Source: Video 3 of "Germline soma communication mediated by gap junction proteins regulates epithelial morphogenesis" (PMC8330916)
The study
The authors examine how somatic follicle cells, the epithelial layer enveloping the germline cells of the egg chamber, change shape during oogenesis, and test the part played by the gap junction proteins Inx2 and Inx4 (Zpg) and by calcium.

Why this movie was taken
It is a control recording of calcium in a live egg chamber. Genotype: c306-Gal4/UAS-dicer2; UAS-GCaMP6; T331-Gal4, meant to express the calcium sensor GCaMP6 (green, brighter when free calcium rises) in the germline nurse cells (T331-Gal4) and anterior follicle cells (c306-Gal4). No gap junction gene is knocked down. Green is overlaid on a grey Nomarski image; single panel. The printed clock (minutes:seconds) runs from 0 to 12:25, 94 frames, so about 8 s per frame; the methods state 5 or 7 s. Scale bar 50 µm. File order and caption indicate Video 3, but the paper has a similar movie with the sensor in nurse cells only, and a swap cannot be fully excluded.

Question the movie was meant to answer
Does the calcium signal change over time in the nurse cells and the follicle cells, where and when, and is there any relation between changes in different cells?

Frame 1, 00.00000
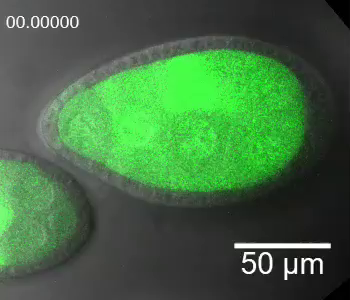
This is a *Drosophila* egg chamber, probably around stage 7–8 from its length of about 150 µm and its follicle layer, which is not yet visibly flattened over the nurse cells. Six large nurse cell nuclei lie in this plane, two of them at the posterior end; no oocyte is obvious. Fifteen nurse cells and an oocyte normally share cytoplasm through ring canals while the follicle epithelium encloses them. In other work, germline cells are also joined to each other and to follicle cells by gap junctions, with Inx4 in nurse cell membranes and Inx2 between follicle and germline cells (PMC2631599), and calcium waves spread among follicle cells (PMC5256874). With these junctions left intact, the movie asks whether nurse cells and anterior follicle cells change their calcium, and whether the changes are related.

At the start, GCaMP6 reports unequal signal among the germline cells. One large nurse cell beside the follicle layer is saturated, and a smaller region around the nucleus of the cell behind the tip is nearly so, whereas the cell at the narrow, probably anterior, tip is dim around its large nucleus. Such sharp steps between neighbours suggest that calcium is regulated locally despite ring canals, although unequal sensor levels could contribute. The anterior follicle cells show little or no signal, meaning low calcium, weak sensor expression or, if files were swapped, no sensor. The younger-looking neighbouring chamber also has a bright germline region. A single frame cannot separate a transient from a steady difference.

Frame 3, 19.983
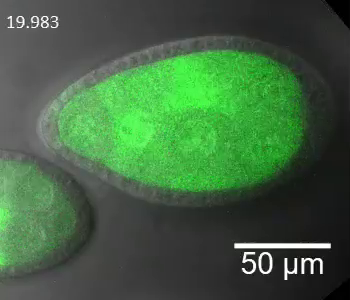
The large, bright nurse cell beside the follicle layer is coming down from high calcium. It was still saturated at about 10 s, but by 20 s its signal has dropped below saturation, so at least part of the difference noted at the start was a transient and not just unequal sensor levels. Saturation hides when the fall began. Nearly all other germline regions also dim by roughly 10–25% over these 20 s, including those that were never bright, so recovery from a shared raised level, or early bleaching, adds to the picture. The smaller bright region nearer the tip hardly changes; it is mainly a nucleus with a dark interior pattern, so its persistence probably reflects slow nuclear clearance rather than a separate transient.

In the large cell, calcium is probably being cleared by pumps into the ER and out of the cell, with some dilution through ring canals possible. No neighbour brightens as this region fades, so there is no visible hand-off. In the adjacent chamber, the bright germline region also shrinks. The follicle cells remain without detectable signal, so no link between the tissues can be judged yet.

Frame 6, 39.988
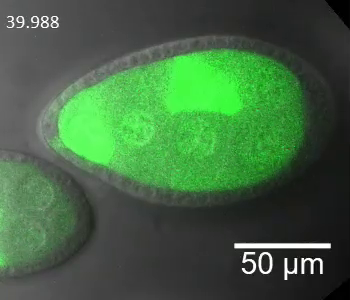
The nurse cells are producing separate calcium transients. The dim cell at the anterior tip starts to rise at about 25 s along one margin beside the follicle layer, and by 40 s the rise has filled most of the cell, advancing at a few µm per second. A regenerative wave of ER release would fit, though entry at that margin could start it. The large cell falls only partway by about 25 s, then returns to saturation by 35 s, so it rises twice without first returning to the low level of its neighbours, more like an oscillation than two isolated events. The cell between them stays low, its nucleus still the brightest part, so ring canals do not visibly equalise calcium here.

A small spot in the follicle layer at the tip rises with the tip nurse cell, doubling by 25 s and tripling by 35 s. It lies next to the margin where the nurse cell rise starts. Spill from the nurse cell could contribute, but follicle cells bordering other parts of the same bright cell stay dark, so a follicle cell response is the better reading. Nurse and follicle signals first appear in the same frame, so neither can be said to lead.

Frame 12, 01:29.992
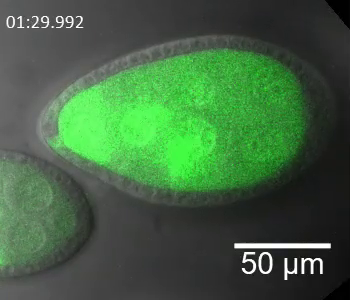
The nurse cells keep firing one by one, and the rise may now be passing between neighbours. The large cell ends its second transient: saturated until about 50 s, it falls steeply by 60 s and is near baseline by 90 s, its nucleus fading last, which supports slow nuclear clearance. The tip cell stays high for about 50 s and only begins to dim at 90 s, so duration differs between cells, perhaps through different ER release or pumping.

The previously quiet cell behind the tip cell starts rising around its nucleus at about 75 s and brightens toward the chamber's centre by 80 s. By 90 s the central cell has fired from its margin facing that cell. This order suggests a relay, perhaps through a ring canal, but independent firing is possible: the brightest zones do not clearly touch.

At the anterior tip, a small spot in the follicle layer strengthens from about 60 s, while the tip nurse cell was already bright. Spill alone now explains it less well; a delayed follicle cell rise is plausible.

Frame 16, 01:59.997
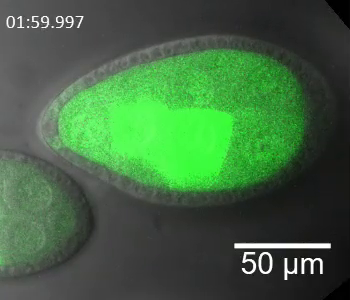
The central nurse cell completes its rise, and its calcium is confined by its own boundary. The bright patch at one margin at 90 s has filled the cell by 100 s, covering about 30 µm in at most 10 s. That speed fits a regenerative wave of ER release, probably through IP3 receptors. The signal stops abruptly at the borders with posterior and lateral neighbours, which stay near baseline through 120 s, so any ring canals there do not pass on more than a slight rise.

The cell behind the tip cell climbs more slowly, spreading from around its nucleus to saturate most of its area only by about 115 s. Because the central cell filled first, a simple one-way relay now looks less certain; calcium or IP3 may also have passed back, or both cells fired independently.

The tip cell clears slowly: it leaves saturation around 90–100 s and is still roughly half raised at 120 s, so anterior calcium falls while its neighbour's rises. The spot in the tip follicle layer declines in step with it, from a peak at about 80 s to less than half that signal by 120 s. Because other follicle cells bordering the tip cell stayed dark throughout, this shared decline suits coupling better than spill.

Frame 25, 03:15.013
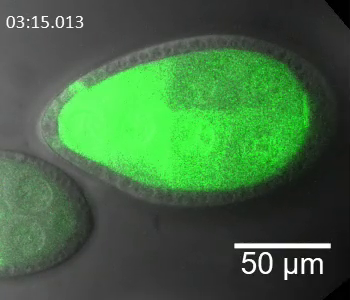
The anterior germline fires again, this time together with a different follicle cell. The tip nurse cell, close to its earlier low level at 160 s, is almost saturated by 170 s, its second transient about 2 min after the first. High calcium then extends posteriorly beneath the lateral follicle layer at roughly 2 µm/s, stopping by 195 s at a sharp border with a dim cell. This suits a regenerative wave, perhaps relayed from the tip cell or its still-saturated neighbour, though saturation hides the source.

One follicle cell beside the tip nurse cell brightens at 170 s, more strongly at 180 s, and is still raised at 195 s. Most of its neighbours remain dark, and the follicle spot that rose with the first tip transient stays flat although the tip cell is equally saturated. Spill is therefore unlikely for either event, and a file swap less likely. Inx2–Inx4 coupling could link the two tissues, but coincidence cannot prove it, and the responding follicle cell changes from one firing to the next.

The central cell meanwhile clears slowly, its nucleus last. At 195 s a thin strip about 10–15 µm long brightens at the posterior pole, between the nurse cells and the follicle layer, and the posterior germline begins to rise beside it. The strip could be a sliver of oocyte or the edge of a posterior nurse cell.

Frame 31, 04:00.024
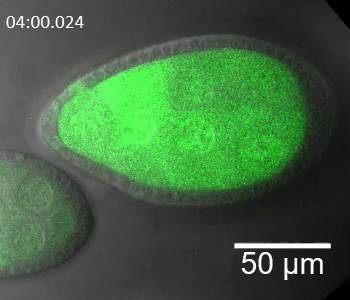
The germline is mostly recovering, with one weak rise passing through its posterior end. From the strip at the posterior pole at 195 s the rise spreads inward, and by 210 s both posterior germline regions are modestly brighter, without saturating. Each contains a large nucleus like those of the other nurse cells, so these are probably two nurse cells rather than the oocyte. They fade by about 235 s, leaving one nucleus slightly brighter, as slow nuclear clearance predicts. Small release or a wave mostly out of the focal plane could explain the low amplitude.

The tip nurse cell begins to leave saturation at about 210–220 s and is falling but still raised at 240 s. The cell behind it has held saturation from about 115 s to beyond 210 s, far longer than the tip cell's plateau, so recovery is timed cell by cell. The lateral germline also stays high. The dim cell behind that lateral region brightens slightly between about 185 and 220 s, with the posterior pair and before the lateral region falls. Slow exchange through ring canals could do this, but so could a small rise of its own.

The follicle cell beside the tip stays raised until about 225–235 s and fades with the tip cell. Together with the darkness of neighbouring follicle cells, that fits coupling.

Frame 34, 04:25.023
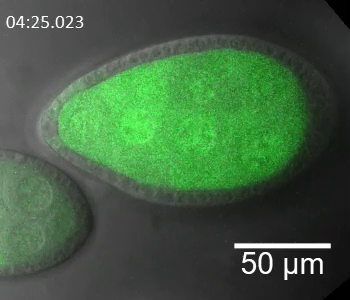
The anterior germline finishes its recovery, and no new transient starts, so no cell is saturated and the whole chamber is briefly quiet. The lateral nurse cell region falls out of saturation by 250 s and most of the way toward its pre-firing level by 260 s. After a plateau of roughly 45 s or more, its calcium therefore clears largely within about 20 s, probably pumped back into the ER and out of the cell once release channels close. Its border with the posterior cell fades because the bright side drops; that posterior cell shows no matching rise, so dilution through ring canals is at most a minor route.

The neighbouring nucleus is now the brightest structure, again lagging cytoplasm. It sits at the lower edge of the lateral bright region, but its own cell filled up to a distinct border at 105–160 s while the lateral region stayed low, so the two are probably separate cells.

The follicle cell beside the tip is back near background, and no other follicle cell responds. Follicle quiet during germline quiet is compatible with coupling, but is weak evidence.

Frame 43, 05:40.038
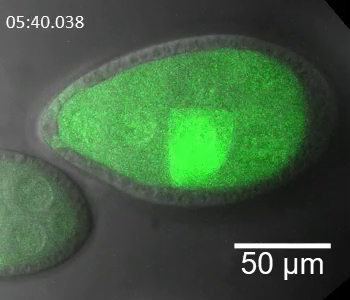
The tip nurse cell fires a third time, and anterior follicle cells fire with it. The nurse cell is saturated by 275 s, at most 10 s after near-baseline, and signal also fills follicle cells on both sides of the tip, including both that responded in the earlier coincidences. A rounded cell between them stays dark; it may be a polar cell, since follicle calcium waves in other work never entered polar cells (PMC5256874). That dark cell argues against simple spill. By 290 s the follicle signal has lost about half its rise while much of the nurse cell remains saturated, and it keeps falling through 300–315 s. This third coincidence strengthens the case for coupling, perhaps by calcium or IP3 through Inx2–Inx4 junctions, but the sampling cannot show which tissue leads. Slightly faster follicle clearance may reflect smaller cell volume.

The nurse cell is well down by 305 s. Its posterior neighbour never fires, so a strong rise does not necessarily pass onward within the germline.

Between 330 and 340 s the same central cell that fired at 90–100 s jumps to saturation over most of its area, its upper and posterior margins still only partly raised. With the cells between it and the tip quiet, independent firing is likelier than relay, though an out-of-plane source is possible.

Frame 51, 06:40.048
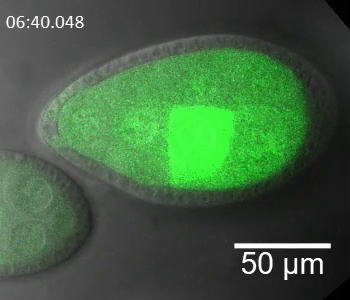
The central nurse cell completes its rise and then holds high calcium for nearly a minute, while the anterior germline settles toward baseline. Its upper and posterior margins, only partly raised at 340 s, saturate by 345 s. The last several µm fill in about 5 s, consistent with a spreading release wave. Calcium then stays saturated through 400 s, probably because ER release or plasma membrane entry keeps pace with pumping, though saturation hides any decline.

Sharp borders persist around the central cell, so even prolonged high calcium does not equalise with its neighbours. Yet the upper nurse cell and both posterior cells creep upward together from about 350 s, gaining roughly 15–25% by 400 s, while the lateral and tip cells gain nothing and the cell behind the tip only a little. The lower posterior cell, just behind the central cell, gains most. This could be a limited leak through ring canals toward one side of the cyst, or the slow start of transients in those cells; scattered light fits less well because the upper posterior cell does not border the central one.

Anterior follicle cells do not fire. The follicle cells bordering the central cell also stay dark, but they may lack sensor because c306-Gal4 is mainly anterior, so this silence says little about coupling.

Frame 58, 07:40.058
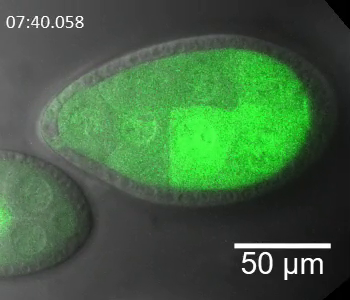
The posterior germline fires as the central nurse cell begins to recover. Before that, the upper nurse cell beside the saturated central cell gives a brief pulse: at 410 s it brightens over its whole outline, then loses more than half of this by 420 s, a much shorter event than the usual plateau and perhaps a release that failed to sustain itself.

The posterior signal stays modest until 440 s, then by 450 s it has jumped across a region spanning more than 50 µm. There was no steady climb into this event, though a slow leak could still have primed it. A jump this fast fits regenerative ER release, or several starting points, rather than diffusion. It ends sharply at the upper nurse cell but crosses the faint border between the two posterior nurse cells, each with its own nucleus, so two coupled cells may be firing together. At 460 s the strip at the posterior pole brightens again, as it did in the weaker posterior rise at 195 s; here it follows the cells. Relay from the central cell is possible but would have taken over 90 s.

The central cell leaves saturation gradually after about 420 s, its nucleus again lagging. By 460 s the younger chamber also has a germline rise. Anterior nurse and follicle cells stay quiet, so this posterior event visibly recruits neither.

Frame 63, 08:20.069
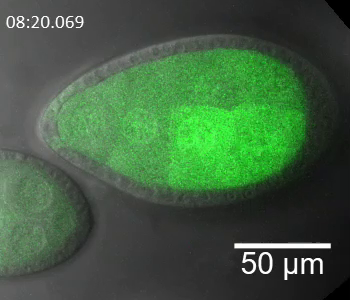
The two posterior nurse cells recover from their shared rise at different rates. The upper one is already falling by 480 s and approaches the level of the neighbouring upper nurse cell by 500 s, while the lower one keeps climbing to a peak at about 475 s, stays near it at 480 s and is still raised at 500 s. Their faint border therefore sharpens, which supports two cells that rose together but shut off release, or pump calcium away, separately. The strip at the posterior pole fades by about 490 s.

The central nurse cell recovers unusually slowly, remaining raised more than a minute after it began leaving saturation, whereas the lateral cell cleared most of its rise in about 20 s. Its contrast with the lower posterior cell is small, so exchange through a ring canal could be sustaining both, but continued release or entry would look similar. The upper nurse cell and the anterior germline do not brighten, so there is no visible hand-off in that direction.

The younger chamber's rise has largely faded by 490 s. Anterior nurse and follicle cells still do not fire.

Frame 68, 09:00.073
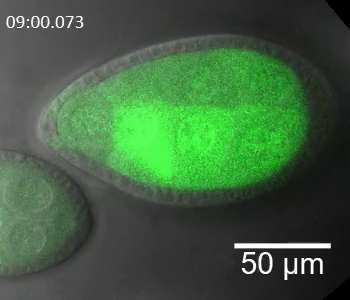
The nurse cell between the tip cell and the central cell fires, starting at its border with the still-raised central cell. It is quiet at 505 s; by 515 s its posterior-lateral corner is saturated, and by 520 s high calcium has spread through its nucleus nearly to the tip-cell border. At about 2 µm/s or more, this again fits a regenerative ER release wave. The upper part of the cell fills more slowly, to about 540 s.

At about 90 s the central cell fired from its margin facing this cell, so the shared border has now been a probable starting site in both directions. A ring canal there could pass calcium or IP3, but the central cell had been high for about 170 s, so any relay is delayed, perhaps by slow leak or refractory channels.

The central and lower posterior cells keep declining slowly. The tip cell, the upper nurse cell and the anterior follicle cells show no clear response, so the rise does not recruit every neighbour.

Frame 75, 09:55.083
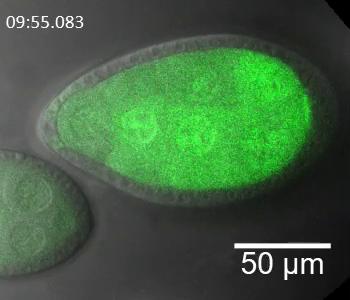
The nurse cell behind the tip finishes its transient, and a new rise starts at the posterior of the germline. Calcium in that nurse cell stays saturated until at least 560 s, then its cytoplasm drops by 580 s to about the central cell's level. A plateau of roughly 45 s followed by a fall within about 20 s resembles the lateral cell's earlier event, so release probably shuts off before pumps take over. Its nucleus lags again. The tip and central cells show no answering rise, so this transient is not visibly relayed.

The upper posterior nurse cell is still quiet at 585 s but bright by 595 s, and the strip at the posterior pole lights up in the same frame. The strip also brightened at 195 and 460 s, each time within about 10 s of a posterior rise, though its order relative to the cells varies. It lies where the two posterior nurse cells meet the follicle layer, so it may be a sliver of oocyte coupled to them by ring canals, or a specialised release or entry site; this plane cannot decide. The rise stops at the upper nurse cell, and the lower posterior cell brightens only slightly apart from this rim. No adjacent saturated cell could have triggered it in this plane, so independent firing is plausible. Anterior follicle cells remain silent.

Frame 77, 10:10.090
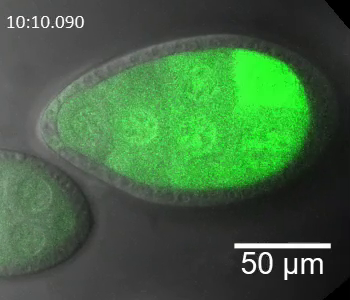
The upper posterior nurse cell completes its transient, and its full rise stays within its own borders. It was only partly raised at 595 s. By 600 s it is saturated through most of its cytoplasm and nucleus, and it holds there at 610 s, as expected if regenerative ER release outpaces pumping. The lower posterior cell does not follow to saturation, although both regions jumped together at about 450 s. That strengthens the case for two cells whose coupling, if any, does not reliably trigger joint firing. The strip at the posterior pole stays bright beside the saturated cell.

Between 600 and 610 s the upper nurse cell and the lower posterior cell brighten, the upper nurse cell by about a quarter. Because the upper nurse cell was still dim when its neighbour first saturated, and now brightens across its width, scattered light alone is a poor explanation; a leak through ring canals or gap junctions, or the beginning of separate rises, is possible.

The nurse cell behind the tip continues its nuclear clearance, and the anterior follicle cells stay silent.

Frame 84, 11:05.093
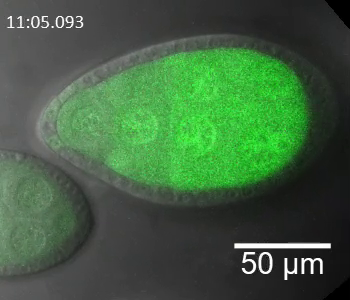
The upper nurse cell fires next to the upper posterior cell, and the posterior half of the germline then settles at a shared, modestly raised calcium level. The upper nurse cell, already rising at 610 s, is bright over its whole outline by 620 s, stays so to about 635 s without fully saturating, and then declines. It starts about 10 s after its posterior neighbour saturates, so a relay between them is plausible, though two independent firings are possible. Over the same period the lower posterior cell gains modestly and the central cell only slightly.

The upper posterior cell stays saturated until at least 625 s, falls by 640 s and matches its neighbours by 660 s. By 665 s the mutual borders are almost gone: the two cells that fired have come down to the level of the two that barely rose. This is the best sign so far of partial exchange within the germline, since calcium or IP3 may leak through ring canals or gap junctions at levels too low to trigger a full release wave. Separate clearance to similar levels would look much the same. The group ends at a sharp border with the nurse cell behind the tip, which stays dim, so any exchange is restricted to certain neighbours.

Anterior follicle cells remain silent.

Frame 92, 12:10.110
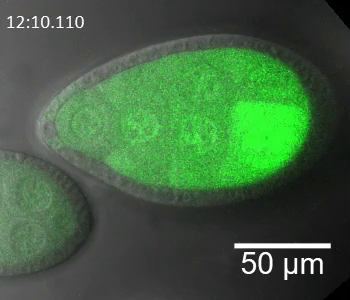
The lower posterior nurse cell launches a full transient, showing that a shared, modestly raised calcium level does not prevent one. At 720 s it is barely above its neighbours; by 730 s calcium is saturated over most of the cell, nucleus included, with only its anterior-lateral corner lagging, as expected for fast regenerative ER release. The rise stops at sharp borders with the central and upper posterior cells. The upper posterior cell is slightly brighter than at 720 s, but neither neighbour has fired, unlike the joint jump near 450 s. The strip at the posterior pole brightened again at 690–700 s with hardly any change in the cells beside it, so it can rise without a nurse cell transient; this could be a failed local release or activity in a separate, mostly out-of-plane cell such as the oocyte.

Before this, the raised group declined slowly, and its border with the nurse cell behind the tip almost vanished by 730 s. The anterior side did not gain, so ordinary clearance on the posterior side explains this without exchange across that border.

The younger chamber shows a small local germline rise at 700–715 s, gone by 730 s. Anterior follicle cells remain silent.

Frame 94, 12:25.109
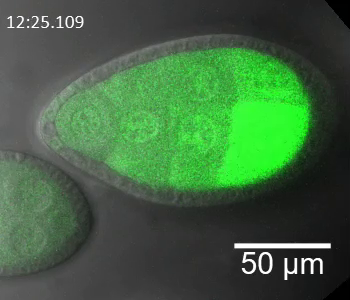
The lower posterior nurse cell completes its transient, and its upper posterior neighbour brightens behind it. At 730 s the lower cell's anterior-lateral corner was still only partly raised; by 740 s saturation has covered the remaining 15 µm or so, fitting a spreading ER release wave.

The upper posterior cell rises modestly by 740 s and further by 745 s, most strongly in a band near the shared border. A thin dimmer line separates that band from the saturated cell, and the rise ends at the upper nurse cell, so simple glare is a poor explanation. Calcium or IP3 leaking through a ring canal or gap junction, or a local release, could produce it. The central cell gains only about a tenth over the same time.

The recording ends before this rise resolves. Anterior follicle cells stay silent, so their link to the germline rests on the three earlier coincidences with tip cell firing.

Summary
The germline works as a set of excitable cells: each nurse cell repeatedly raises calcium on its own schedule, even though ring canals, and gap junctions in other work (PMC2631599), should join them. A transient fills a cell at about 2 µm/s or faster, holds from about 10 s to about 2 min and then clears, probably through ER release followed by pumping. Most stop at cell borders, as in the cell-shaped signals at 2:00, 6:40 and 12:25. The upper nurse cell was high at the start and at 35–50 s, pulsed briefly at 410 s and fired at about 620 s. The tip cell fired from about 25, 170 and 275 s, the central cell from about 90 and 340 s, and the cell behind the tip from about 80 and 515 s. Two posterior cells, both with nurse cell nuclei, rose together weakly near 200 s and strongly near 450 s; then the upper fired at about 595 s and the lower at about 730 s. Follicle cells at the anterior tip rose with all three tip cell firings, and otherwise gave no clear response.

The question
The movie answers this partly. It shows clearly that nurse cell calcium changes over time, cell by cell and asynchronously (2:00, 6:40, 9:55, 12:25). Follicle cell calcium also changes, but rarely and only beside the tip: one spot at 25–100 s, another cell at 170–235 s, and cells on both sides at 275–300 s. Each coincided with a tip cell firing, which fits communication through Inx2–Inx4 junctions. Spill is a poor explanation, because the first spot stayed dark in the second firing although the nurse cell was equally saturated; in the companion recording with sensor only in nurse cells, follicle cells beside saturated cells also stay dark. Frames are too sparse to show which tissue leads. Between nurse cells, relay is inconsistent: some neighbours fire within about 10 s of each other (upper posterior then upper nurse cell, 600–620 s), while many never follow. One chamber without a knockdown comparison cannot show that gap junctions are required.

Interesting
1. Nurse cell nuclei stay bright after cytoplasm clears (cell behind the tip at 265 s and 9:55). Slow exchange across the nuclear envelope could prolong calcium effects on transcription. I am confident of the lag, less so of its meaning, since nuclear sensor level also matters. Separate nuclear and cytoplasmic ratiometric sensors would test it.

2. By 665 s, four central and posterior nurse cells had converged on a modest shared level after two of them fired, although large transients stop at borders. Ring canals or gap junctions may carry slow leaks too weak to trigger release. Confidence is low to moderate; separate clearance to similar levels looks the same. Uncaging IP3 or calcium in one cell, with a diffusible dye marking open channels, would test it.

3. A thin strip at the posterior pole brightened at 195, 460, 595 and 690–700 s, three times within about 10 s of posterior nurse cell rises and once almost alone. It may be a sliver of oocyte; confidence is low. Imaging several planes with an oocyte marker would tell.

4. Firing shifted posteriorly: the tip cell never fired again after its third transient, while later events were mostly central or posterior. This could reflect refractoriness, store depletion or culture decline; chance is possible with so few events. Longer recordings of many chambers, with ER calcium sensors, would distinguish these.

